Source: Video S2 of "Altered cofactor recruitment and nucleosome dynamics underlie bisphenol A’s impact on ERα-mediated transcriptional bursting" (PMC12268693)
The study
The authors use single-molecule imaging and genomics in human MCF-7 breast cancer cells to ask how non-canonical estrogen receptor ligands, such as bisphenol A (BPA), affect transcription of estrogen-responsive genes.

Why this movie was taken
It is part of the live-cell comparison of TFF1 transcription under E2 and BPA. In this TFF1-MS2 line, three endogenous TFF1 alleles carry 24 MS2 stem loops in the 3′ UTR. MS2 coat protein fused to eGFP (shown in grey) binds the loops in new RNA, so a site of active transcription can appear as a bright spot. Cells were hormone-depleted for 2 days, then given 10 μM BPA 8 h before imaging. Spinning-disk confocal, 60× objective; analysis used maximum projections of 7 planes 0.8 μm apart and crops around single tracked nuclei. One frame per 100 s, 512 frames, 14.2 h; the file has about 256 distinct frames. No scale bar.

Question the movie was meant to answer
Does TFF1 transcription occur in this cell under BPA, and if so, when and for how long?

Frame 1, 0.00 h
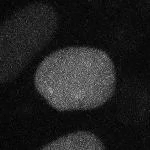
This MCF-7 nucleus carries three TFF1 alleles able to report their own transcription. Estrogen receptor α, when it binds ligand, occupies elements near TFF1 and recruits coactivators that help RNA polymerase II initiate. From other work, TFF1 fires in bursts separated by silences that can last hours, even under saturating estradiol. As polymerases pass the 3′ UTR, each new RNA displays 24 MS2 loops. MCP-eGFP binds them, so several nascent RNAs held at one allele should make a bright spot, which fades once they are released. BPA is a much weaker ligand than E2, and the test is whether BPA-bound receptor can still trigger bursts, and how often or how long.

About 8 h into BPA treatment, no allele is convincingly active. MCP-eGFP fills the nucleus almost evenly and is scarce in the cytoplasm, as expected of a nuclear-localised coat protein, so the signal is mostly free reporter waiting for RNA. The neighbouring nuclei hold different amounts, which probably reflects reporter expression rather than TFF1 activity. A slightly brighter patch near one edge of the nucleus could be a weak transcription site, but it barely exceeds the grainy background; it would have to persist or sharpen to count. Low-level transcription could also hide beneath the free pool.

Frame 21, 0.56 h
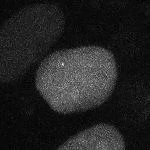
BPA-bound receptor appears able to support TFF1 transcription here, through brief bursts at what are probably two different alleles. The faint patch near the nuclear edge now looks like a real transcription site: it sharpens into a distinct spot by 0.08 h, weakens by 0.19 h and is undetectable by 0.28 h. A few polymerases probably passed the MS2 loops close together, then their RNAs were released faster than new ones were made. The visible burst lasted roughly 10–15 minutes, though it may have begun before the movie.

After a quiet stretch, a second compact spot lights up at 0.56 h, well away from the first. The nucleus has turned too little to carry one locus that far, so a second allele is the likeliest source, firing independently even though all three share the same ligand and receptor pool. A clustered or released RNA could mimic a site in one frame, so persistence at this position is the test. The even MCP-eGFP pool is otherwise unchanged.

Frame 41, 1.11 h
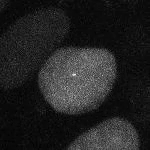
An allele near the middle of the nucleus has probably begun a new TFF1 burst. A weak focus appears there at 0.92 h, is barely detectable at 1.03 h, and returns much brighter at 1.11 h. Its return to nearly the same nuclear position favours a chromatin-bound locus over a drifting RNA. Probably one or a few transcripts came first, then several polymerases followed closely enough for nascent RNAs to accumulate faster than they were released. The dim phase could also reflect noise near the detection limit.

The 0.56 h spot passes its persistence test: it holds one nuclear position in consecutive 100-second views until 0.61 h and is gone by 0.64 h. A burst of about five minutes at a second allele is therefore likely, and it isn't unusually short: in estradiol-treated cells of this line the median visible burst lasts about 7 minutes (PMC12458927). The new site lies well inward of that spot, and the nucleus has turned only about 10° since the start. Edge, second and central sites are thus probably three different alleles, each firing at its own time.

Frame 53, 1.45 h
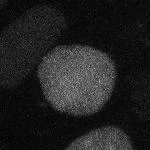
The central TFF1 allele has finished its burst and returned to silence. The focus stays at nearly the same nuclear position through 1.28 h, which strengthens the case for a chromatin-bound locus making RNA rather than a drifting transcript. Its output is uneven: it dims by 1.17 h, brightens again at 1.23 h, weakens at 1.28 h and is not convincingly detectable from 1.34 h onward. The likeliest reading is two closely spaced groups of polymerases, with the first RNAs released before the second group reached the loops. Movement of the locus in depth could also cause the dip.

Counting from the weak focus at 0.92 h, activity lasted roughly 20–25 minutes. Initiation probably stopped some minutes before the spot vanished, since polymerases already on the gene must finish and release their RNAs. The diffuse MCP-eGFP pool remains, so the loss reflects missing nascent RNA rather than missing reporter. BPA is presumably still present, so this allele can fall silent despite continued ligand.

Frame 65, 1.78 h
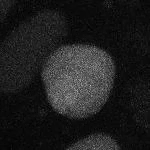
All three TFF1 alleles appear silent, or too weakly active to detect. No compact focus persists between frames from 1.45 to 1.78 h, and a slight central brightening at 1.67 h is gone by the next frame, so it doesn't count as a burst. The central allele has now been quiet for about 25 minutes since its last visible RNA, roughly as long as its burst lasted. Its promoter has therefore probably entered a true off period rather than a short gap between polymerases, although occasional single transcripts could be lost in the free MCP-eGFP.

A broad, soft brightening near the lower edge of the nucleus persists, but it is much wider than the earlier transcription sites. It more likely reflects uneven free reporter, perhaps where the nucleus is thicker or where fewer nucleoli exclude the protein. The nucleus also narrows slightly at that end, a modest change in shape with no visible link to transcription.

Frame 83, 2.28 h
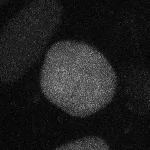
Two TFF1 alleles are probably active at once, but only briefly. After about 50 minutes without a convincing burst, two compact foci light up together at 2.09 h, one near the middle of the nucleus and one near its upper edge. A single drifting RNA can't explain both. The central focus holds its place for three to four consecutive views and is gone by 2.17 h, while the upper one lasts to about 2.20 h. Nascent RNAs were therefore probably held at each allele for roughly 4–8 minutes and then released.

The central focus lies where the earlier burst occurred, so that allele has probably refired after about 50 minutes. The upper one matches the allele seen at 0.56 h once nuclear turning is allowed for. The shared timing could be coincidence between independent promoters or a brief common rise in activating factors; one coincidence can't separate these. A momentary improvement in focus is unlikely, because the foci last several views and end at different times. The nucleus becomes slightly more angular and turns by roughly 20° between 2.0 and 2.4 h, with no evident link to transcription.

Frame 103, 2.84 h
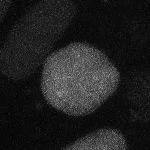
Two TFF1 alleles take turns making RNA here. At 2.42 h a compact focus lights up on the side of the nucleus facing the dim neighbour, holds nearly the same position to 2.51 h and shows weakly again at about 2.67 h. The nucleus has turned by about 50° since the start, which would bring the edge allele active at 0.1 h close to this place. That allele has therefore probably refired after a little over two hours, in a weak and interrupted burst of one or a few RNAs.

The upper allele flickers faintly at 2.39 and 2.53 h, then fires a comparatively strong burst from 2.70 to 2.81 h, leaving only a trace at 2.84 h. Several polymerases probably crossed the MS2 loops close together, and most of their RNAs were then released without replacement. Its position agrees with the upper focus at 2.12 h, so this looks like one allele refiring after a main gap of about 30 minutes. One allele fades before the other peaks, which suggests that each promoter keeps its own timing although both share the same BPA-bound receptor. The central allele shows no convincing refiring.

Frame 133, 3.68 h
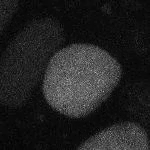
The TFF1 alleles have returned to a silent state, or one too weak to detect. The upper allele's remaining nascent RNA is gone by 2.98 h, so its latest visible burst lasted only about 7–10 minutes, and no compact focus holds its position through 3.68 h. Fine bright grains near the nucleus's lower-right margin at 3.68 h are no stronger than the surrounding flicker and don't count as transcription. With one image every 100 seconds, a burst like those at 2.12 h or 2.76 h would have appeared in several views, so this silence of about 50 minutes is probably real, although one or two RNAs could hide in the free reporter.

The MCP-eGFP pool stays high, so missing reporter doesn't explain the quiet. BPA-bound receptor probably starts productive bursts only occasionally here, although E2 alleles also have long off periods and this stretch alone can't show a BPA effect. The nucleus rounds up, then becomes angular again as neighbouring nuclei shift, probably through cytoskeletal forces, without an accompanying transcription site.

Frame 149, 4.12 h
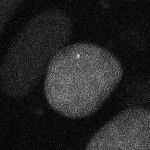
A TFF1 allele near the upper edge of the nucleus has started a new burst, ending over an hour without a convincing transcription site. No focus is visible through 3.98 h, but a compact one appears at 4.04 h and is brighter at nearly the same nuclear position by 4.12 h. The nucleus barely changes shape meanwhile, so this persistence favours nascent RNAs held on chromatin over a drifting transcript. The growing signal suggests that polymerases are reaching the 3′ loops faster than finished RNAs are leaving. Initiation must have begun somewhat earlier, probably by minutes, since the loops lie near the end of the gene.

The site lies in the same general region as the upper foci at 2.12 and 2.76 h, so one allele may be refiring after about 70 minutes, though its identity remains uncertain. The focus looks slightly elongated at 4.12 h, which could reflect paired sister copies, locus motion or noise. No other allele is convincingly active, so this onset looks local to one promoter rather than nucleus-wide.

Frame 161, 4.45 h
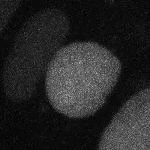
The TFF1 allele near the upper edge of the nucleus has already shut its burst down. The focus that was brightest at 4.12 h leaves at most a weak trace near the same site at 4.18 h, and nothing compact holds a position from 4.23 to 4.45 h. Visible RNA therefore lasted about 5–15 minutes. This fits a small convoy of polymerases that crossed the loops together and released their RNAs with few followers, so the brightening at 4.12 h was the burst's peak rather than the start of sustained output.

Similarly brief foci in this region at 2.12 and 2.76 h suggest that, if this is one allele, BPA-bound receptor supports only short productive episodes there, with longer and irregular gaps. Movement in depth is a less likely cause of the loss, given the several-plane projection. The free MCP-eGFP pool is steady, and the neighbouring nucleus shifts without any accompanying transcription site.

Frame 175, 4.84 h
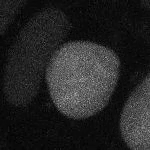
A TFF1 allele near the upper edge of the nucleus has fired and shut off again, in a burst lasting no more than about 10 minutes. No focus is visible through 4.65 h. A compact spot then stands well above the free MCP-eGFP at 4.71 h, leaves a weak remnant at the same nuclear position at 4.79 h, and is gone by 4.84 h. The remnant's fixed position favours RNA held on chromatin over a drifting transcript. Going from nothing to the peak in under 4 minutes suggests that several polymerases reached the loops almost together, and the quick fade suggests few followed.

If this is the allele active around 4.12 h, its gap was only about half an hour, against roughly 70 minutes before, so the off periods vary more than the bursts do. That is compatible with BPA-bound receptor repeatedly reopening the promoter without sustaining initiation, though no E2 comparison is possible here. The adjacent nucleus moves away, with no evident link to the burst.

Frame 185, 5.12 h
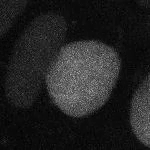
The TFF1 alleles have stayed silent, or below detection, since the upper allele released its last visible RNA. No compact focus holds a nuclear position from 4.84 to 5.12 h. A single bright grain near the middle of the nucleus at 4.98 h is absent in the next view, so it doesn't count as refiring of the central allele. These views are only about 2–3 minutes apart, so a burst like those at 4.12 or 4.71 h would probably have been caught, making this silence firmer than the sparsely sampled one before 3.68 h. At about 20 minutes, though, it is still shorter than earlier gaps and says little about whether the promoter has entered a deeper off state. The MCP-eGFP pool is steady, so reporter remains available.

The nucleus becomes slightly more oval while the gap to one neighbour widens. Because the crop follows the tracked nucleus, either cell could be moving, probably through ordinary crawling within the epithelial sheet.

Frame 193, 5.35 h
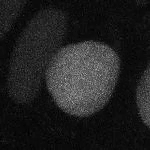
The TFF1 alleles remain silent or below detection, with no compact focus holding a nuclear position through 5.35 h. A bright grain in the left half of the nucleus at 5.35 h is no stronger than the flicker elsewhere and would need to persist to count. The visible silence has now reached about 30 minutes, matching the short gap before the 4.71 h burst, so it still can't distinguish an ordinary pause from a deeper off state. Views only 2–4 minutes apart make a missed burst like the earlier ones unlikely, although isolated transcripts could hide in the free MCP-eGFP, which stays abundant.

The nucleus flattens slightly along its upper-left side, probably under cytoskeletal tension, with no sign that this affects TFF1. The right-hand neighbour shifts much farther than the left-hand one, so movement of the tracked nucleus alone can't explain the change: the neighbouring cell is itself probably crawling or being pulled within the sheet.

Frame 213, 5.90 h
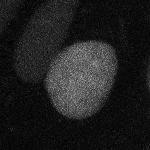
The TFF1 alleles still show no convincing burst, so the visible silence has reached about 65 minutes. That approaches the roughly 70-minute gap before the 4.04 h burst and still fits the promoter's irregular off periods. A soft brightening in the upper-right part of the nucleus at 5.82 and 5.90 h is too broad and weak to count as nascent RNA at an allele; a tighter, brighter focus there would change that. Bright grains along the lower margin at 5.54 h are gone in the next view. None of the 100-second views in this stretch holds a compact focus, so even a burst of a few minutes is unlikely to have slipped by, and MCP-eGFP remains plentiful.

Both neighbouring nuclei shift in nearly the same direction relative to the tracked one, so this time the tracked cell's own crawling could explain most of the change. Its nucleus becomes more oval, flattening where it faces the dim neighbour, probably because the crowded cells press on each other. No transcription site accompanies this deformation.

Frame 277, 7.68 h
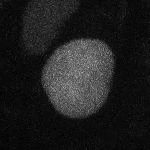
The central TFF1 allele has probably fired again, ending about two hours with no confirmed site anywhere in the nucleus. A compact focus appears well inside the nucleus at 6.96 h, holds its place through 7.04 h, then returns faintly at 7.21–7.24 h. Visible RNA therefore lasted about 7 minutes, with perhaps one or two later transcripts. The other known sites lie much nearer the nuclear margin, so this is most likely the allele active at 1.1 and 2.1 h, silent for nearly five hours since. A faint patch near the upper margin at about 7.5 h is too weak to count.

The preceding quiet, from 4.8 to 6.9 h, holds in views 100 seconds apart, so it probably reflects a real off period at all three promoters. It isn't extreme: TFF1 silences under estradiol range from minutes to days (PMC12458927). The soft brightening at 5.90 h never tightens into a focus, so it was probably uneven free reporter.

The dim neighbour withdraws, while the other neighbour leaves the field between 6.79 and 7.10 h. The tracked nucleus narrows, then broadens again, which probably reflects easing contact or cytoskeletal tension.

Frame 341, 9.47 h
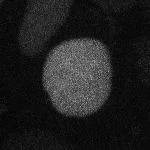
An allele near the nuclear margin, just past the tip of the dim neighbour, has probably made RNA in three weak flashes. A faint compact focus holds its place for two or three consecutive views at 8.07–8.13, 8.49–8.52 and 9.33–9.36 h, so each lasts about 3–5 minutes. After allowing for nuclear turning, all three sit near the path of the edge allele that fired at 0.1 and 2.4 h. Each is close to the detection limit, as expected of one or two nascent RNAs; under estradiol an active TFF1 site also carries only about two (PMC12458927). Each flash alone could be doubted, but their return to one place favours a chromatin-bound locus.

TFF1 is thus less active than early on, but not shut down. A site is visible in somewhat under a tenth of the views from about 4.7 to 9.5 h, against about a quarter before. Chance, fewer active receptors or scarcer cofactors could each explain the drop. MCP-eGFP stays plentiful.

The dim neighbour reverses its earlier withdrawal, advancing along the tracked nucleus until about 8.58 h and then retreating. The facing side of the nucleus flattens as it approaches and rounds out by 9.47 h, strengthening the case for mechanical contact.

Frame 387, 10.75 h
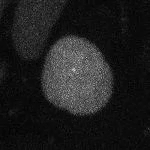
TFF1 activity is picking up again, at two alleles in succession. The edge allele, now lower in the nucleus, fires first: a bright compact focus holds its place from 10.22 to 10.33 h, about 8 minutes, and fades. It is stronger than that allele's flashes between 8 and 9.4 h, so more polymerases probably crossed the loops close together. A second focus then appears well inside the nucleus at 10.69 h and persists through 10.75 h. Its inner position favours the central allele, which last showed RNA at about 7.2 h. It rises from nothing within a few minutes, which suggests that several polymerases arrived in a short convoy.

Both promoters were therefore in reversible off states, and permanent loss of BPA or receptor activity becomes unlikely. The change is one of frequency and strength, since weak activity never ceased altogether.

The nucleus tapers into an egg shape, flattening most on the side away from the dim neighbour. Contact with that cell therefore can't be the whole explanation. The nucleus also turns by about 20°, reversing part of its early rotation, so nuclear rotation contributes, probably driven by cytoskeletal forces.

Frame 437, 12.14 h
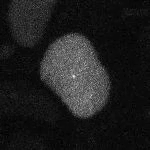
All three TFF1 alleles fire together, in the strongest activity so far. The central allele, already on, keeps its focus nearly continuously until 11.58 h, with short dips near 10.80 and 11.17 h, so RNA was visible there for almost an hour. The edge allele, low in the nucleus, joins from 10.80 to 11.08 h, and the upper allele, now toward the left margin, from 10.91 to about 11.36 h. All three shine together for about 10 minutes, from 10.91 to 11.08 h. Their positions agree with the three loci used earlier once nuclear turning is allowed for, and their number matches the tagged alleles.

The alleles then diverge. The upper one flashes again at 11.5 h, the edge allele refires alone for about 5 minutes at 11.61–11.67 h, and the central one returns from 11.86 h and is still bright near 12.1 h. The overlap hints at a shared change, perhaps in cofactors or receptor activity, but each promoter still stops and restarts at its own time. The central allele's long signal probably reflects repeated initiation, although slow RNA release could add to it.

The nucleus elongates and indents on its lower-left side where a faintly labelled cell moves alongside, probably pressing on it, while transcription continues.

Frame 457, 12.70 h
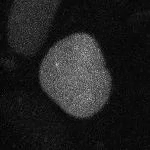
The central TFF1 allele shuts off just as the upper allele, now on the left side of the nucleus, begins a run of short flashes. The central focus is last seen at 12.17 h and is gone by 12.22 h, so its remaining nascent RNAs were released within minutes with few polymerases following. Its blank stretch to 12.70 h probably reflects a real off period.

On the left, a clear focus at 12.17–12.20 h fades by 12.25 h, returns at 12.56–12.59 h, and shows again at 12.70 h, always at nearly the same nuclear position. That recurrence favours a chromatin-bound locus, the same left-hand allele seen at 10.97 h. Each flash lasts only one to three views, so probably one or two RNAs crossed the loops at a time, with no sustained convoy. One allele stopping as another flickers fits independent promoter timing under BPA.

The lower-left indentation fills out as the nucleus rounds, probably as local tension eases, with no clear link to transcription.

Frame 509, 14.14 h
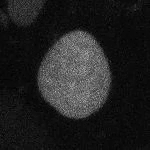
TFF1 activity dwindles to isolated weak flashes. The left-hand, upper allele goes dark after 12.70 h and flashes once more at about 12.95 h, at nearly the same nuclear position. The views between are blank, so these are separate, minutes-long events and not one sustained burst. The edge allele, low in the nucleus, shows a faint focus at 12.84–12.86 h and again at 14.01–14.09 h, close to the detection limit, as expected of one or two RNAs. The central allele shows no convincing activity. MCP-eGFP stays plentiful.

A dim pocket in the free MCP-eGFP deepens beside the left-hand locus around 12.9–13.1 h and fills in by about 13.5 h. It is probably a shallow dent in the nucleus or a nucleolus moving into view, and it shows no clear link to the last flash.

Across the movie, then, TFF1 does fire under BPA, in scattered bursts before 5 h, sparse ones from 7 to 9.4 h and a strong cluster from about 10.2 to 12.2 h. One cell can't show that any of this timing is specific to BPA.

The dim neighbour withdraws, and the nucleus smooths into an egg shape, probably under less contact or tension.

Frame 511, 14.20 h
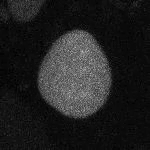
The TFF1 alleles are silent or below detection as the movie closes, a few minutes after the edge allele's faint flash at 14.01–14.09 h. That focus leaves no lasting trace, so its one or two RNAs were probably released. No compact focus holds a nuclear position across these closely spaced views. A soft brightening in the upper part of the nucleus at 14.14 h is lost in the flicker at 14.17 h and resembles a small bright patch there at 14.20 h. It is too weak and inconsistent to count as nascent RNA, though the start of a weak burst can't be excluded because no later view can test it.

MCP-eGFP remains plentiful, so reporter is not limiting. Four minutes without a burst says little about the promoters: it fits an ordinary off period and doesn't show that BPA's effect has ended. The neighbouring nucleus withdraws slightly farther, probably through continued cell movement, while the tracked nucleus keeps its egg shape.

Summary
BPA-bound estrogen receptor probably helps RNA polymerase II start TFF1 transcription here. Each allele gathers MCP-eGFP into a spot while it holds looped RNAs, then loses the spot as they are released. Allowing for nuclear turning, the recurring sites map to three loci, matching the three tagged alleles. The edge allele fires at 0.00–0.19 h, around 2.4–2.7 h, in weak flashes at 8.1, 8.5 and 9.3 h, then more strongly at 10.22–10.33 and 10.80–11.08 h, with a short burst at 11.61–11.67 h and faint flashes near 12.85 and 14.05 h. The upper allele fires at 0.56, 2.12, 2.75, 4.1 and 4.7 h, then from 10.91 to 11.36 h and in short flashes to 12.95 h. The central allele fires at 0.92–1.28, 2.1 and 7.0 h, almost continuously from 10.69 to 11.58 h and again from 11.86 to 12.17 h. All three overlap for about 10 minutes around 11.0 h. No site is confirmed from 4.8 to 6.9 h. Abundant free MCP-eGFP throughout means reporter was not limiting, but it could hide single transcripts.

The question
This movie answers the question partly. TFF1 very probably is transcribed in this cell: compact foci hold their nuclear position over consecutive 100-second views and return to the same loci. Visible bursts last from about 2 to 55 minutes with a median near 7, and a site is visible in roughly a fifth to a quarter of the views. Gaps at one allele run from minutes to about six hours. The weakest flashes lie near the detection limit, and locus identities rest on tracking a reshaping nucleus. The companion movie, supposedly E2, also shows repeated bursts at up to three sites, visible in roughly a quarter to a third of views. With one cell each, no untreated control and the file identities unconfirmed, this cannot show that BPA caused the activity or its timing.

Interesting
1. The alleles seem to reactivate together: after hours of sparse activity, all three are on for about 10 minutes around 11.0 h, then diverge. Shifting the three traces at random reproduces that much triple overlap only about 1% of the time, but the test was chosen after seeing it, in one cell. A shared change in receptor, cofactor or cell-cycle state could reopen all three promoters. Confidence is low to moderate. Cross-correlating allele traces over many cells, with a cell-cycle reporter, would test this.

2. Off periods vary more than bursts: most bursts last under 10 minutes, while gaps at one allele run from minutes to hours. Under estradiol, high- and low-expressing cells likewise share a median burst of about 7 minutes but differ in off time, 43 against 63 minutes (PMC12458927). BPA-bound receptor may therefore limit promoter reopening more than burst length. Confidence is low. BPA and E2 dose series, with one allele's DNA tagged, would show which interval changes.

3. The nucleus turns and deforms with its neighbours: it rotates by about 50° by 2.5 h and later turns back, its facing side flattens as the dim neighbour approaches until 8.58 h, and it indents near 12.1 h where a faint cell lies alongside. Mechanical contact is moderately likely, but the egg shape at 10.75 h needs another force. No link to TFF1 is evident. Membrane labelling, actomyosin inhibition and controlled confinement while recording TFF1 would test both.

